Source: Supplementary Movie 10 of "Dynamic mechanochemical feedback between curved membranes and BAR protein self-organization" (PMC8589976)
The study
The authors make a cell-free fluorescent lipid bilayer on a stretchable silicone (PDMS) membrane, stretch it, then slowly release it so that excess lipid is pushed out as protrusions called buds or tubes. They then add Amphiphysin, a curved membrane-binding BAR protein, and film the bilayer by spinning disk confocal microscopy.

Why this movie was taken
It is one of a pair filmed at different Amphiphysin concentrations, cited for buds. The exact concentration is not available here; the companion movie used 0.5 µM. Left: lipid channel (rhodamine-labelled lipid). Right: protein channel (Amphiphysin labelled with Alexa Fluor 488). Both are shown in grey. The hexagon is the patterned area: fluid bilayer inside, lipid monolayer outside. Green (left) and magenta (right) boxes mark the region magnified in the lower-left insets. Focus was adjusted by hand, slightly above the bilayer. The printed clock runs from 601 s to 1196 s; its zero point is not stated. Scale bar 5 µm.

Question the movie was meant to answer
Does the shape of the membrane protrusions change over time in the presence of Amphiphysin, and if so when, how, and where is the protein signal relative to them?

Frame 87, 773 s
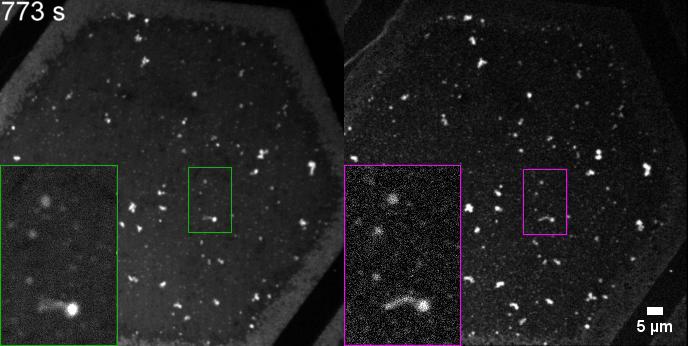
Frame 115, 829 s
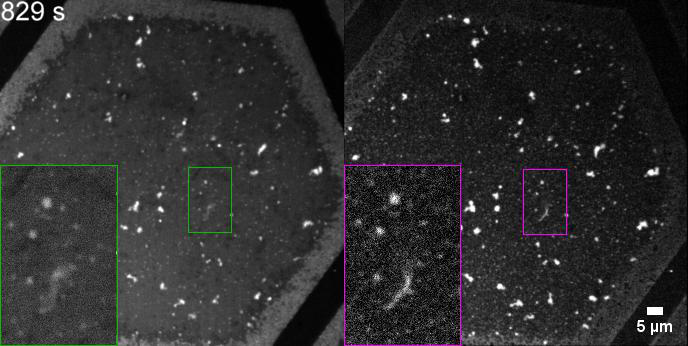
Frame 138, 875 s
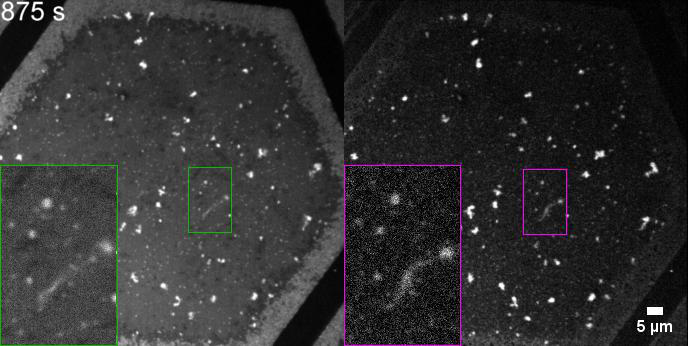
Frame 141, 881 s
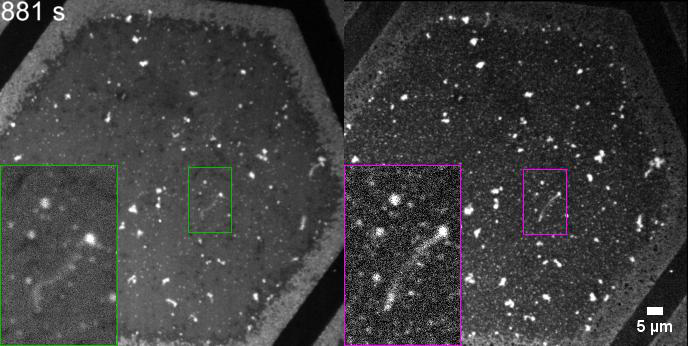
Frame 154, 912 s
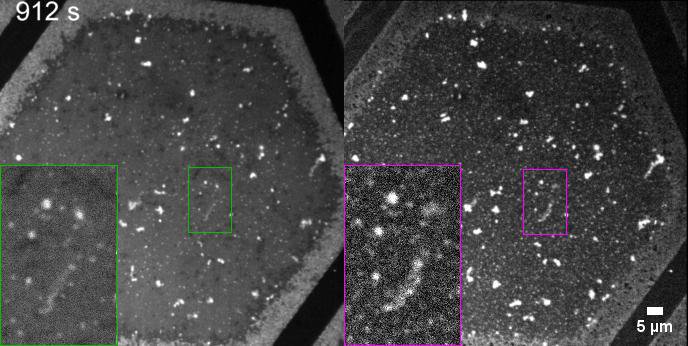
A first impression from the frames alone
Bud becomes a tube through a long-lived head-on-stalk intermediate, with Amphiphysin favouring the stalk. The bud does not stretch uniformly. Its round, lipid-rich head survives at the tip while a thin Amphiphysin-lined stalk lengthens between head and anchor for over 200 s (sharp at 773, 793, 805 and 895 s). The head dominates the lipid channel much more than the protein channel, so the protein-to-lipid ratio is higher on the stalk. In-focus head lipid falls as the stalk grows, while a neighbouring bud does not dim. This looks like two coexisting membrane states, a weakly coated sphere and a coated narrow tube, exchanging lipid. BAR proteins are known to sort to high curvature; inferring that conversion proceeds as a moving boundary goes beyond that.

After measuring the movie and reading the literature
Membrane bud grows a stalk, as published
In all three buds we followed, in three movies, a round membrane bud became a tube by growing a thin stalk from its base; the bending protein seems richer on the stalk in the one bud we measured, and the source paper already reports, measures and models all of this.

What this movie cannot settle comes first. Whether the stalk carries more protein per lipid than the head was measured on one bud, and the cleanest test is weak: in seven frames clipped in neither channel, after removing stationary spots under the stalk, only four of seven show it (median 1.17). No no-protein movie was run; the published control, Fig. 1d, ends as round buds.

The shape change is clear. Amphiphysin is a curved protein that binds and bends membranes. The bud is compact until 665 s, when a short stalk appears; a bright head then rides at the end of a stalk fixed to one anchor, still clear at 895 s. The stalk lengthens from about 7 to 15 um in projection, roughly 80 nm/s. An earlier recording of the same field shows this bud compact from 0 to 596 s, which argues against a long hidden stalk. The same form appears in the inset bud of Movie 9 and of Movie 11, where the protein carried no dye: three of three buds. Pressurised caps did not do it in the frames viewed.

Relative to a neighbouring bud, head lipid falls from 3.9 to 1.4, or from 4.2 to 2.5 using the best-focused frames, while stalk lipid rises from 1.8 to 2.8. The median total falls and its upper estimate is roughly flat. Transfer from head to stalk is therefore plausible but inferred. The larger, partly clipped set favours protein on the stalk: 47 of 49 frames, 24 of 24 with a focused head, and 40 of 49 after subtraction, median 1.70. Stationary buds differ among themselves by 1.3 to 1.8, so the size is not fixed here.

All of this is the paper's own result. It cites this movie for a thin tube growing from the bud's base, reads it as a progressive transition between a lightly and a densely coated state, and reports vesicle shrinkage and rates of 20-75 nm/s. Fig. 2h draws it, Fig. 3a shows it beside a simulation, and Fig. 3e gives about two-fold enrichment in 15 measurements, by the lipid-normalised method the reader proposed. The moving-boundary idea restates its headline. Coexisting protein-rich and protein-poor segments on tubes were known for IRSp53. What remains is that the stalk ratio shows no trend with length on one bud, expected from the published model.

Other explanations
1) Clipping, defocus, static puncta or channel timing produce the measured ratio (about 20% that this movie contains no true enrichment). For: static-subtracted unclipped frames give 4 of 7, and stationary buds differ by 1.3-1.8. Against: 24 of 24 well-focused frames before subtraction, 40 of 49 after it, and about two-fold in n = 15 in the paper.
2) A pre-existing vertical tube seen end-on tilts into view (about 5%). For: no z-stack; a reviewer raised it. Against: path doubles over about 105 s, head p90 falls, bud compact since 0 s.
3) Elongation without protein (about 3%). For: not tested by me. Against: Fig. 1d and the text report tubes relaxing to buds without protein.
4) Separate vesicle stuck to a tube (about 2%). Against: in all 3 buds the head starts at the anchor and moves off it.

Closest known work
PMC8589976 (source, opened): same event, same movie, same ratio method, same coexistence reading. Left as new: only the time course of the ratio on one bud, which is weak.
PMC4634128 (opened): IRSp53 I-BAR sorts to curved tubes and forms coexisting protein-rich thin and protein-poor wide segments; differs in protein, curvature sign and use of pulled tubes.
Sorre et al. PNAS 2012 (amphiphysin enrichment 1.8-5.4 on pulled tubes): known only as quoted in the peer review file, not opened.
PMC4750063, PMC6219572: search-result openings only.

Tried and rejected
First segmentation lost the lipid tube when the head was out of focus and gave absurd late ratios; replaced by path tracing. Raw head brightness over time rejected for clipping and the step near frame 87. Static-puncta subtraction was added on review and weakened the enrichment claim. Movie 14 was opened as a repeat but is the same field. Movie 19 is not a no-protein control. All 5 movie openings were used, so the no-protein Movie 3 could not be run. Ratios in Movie 9 were not measured: one bud, changing protein display.

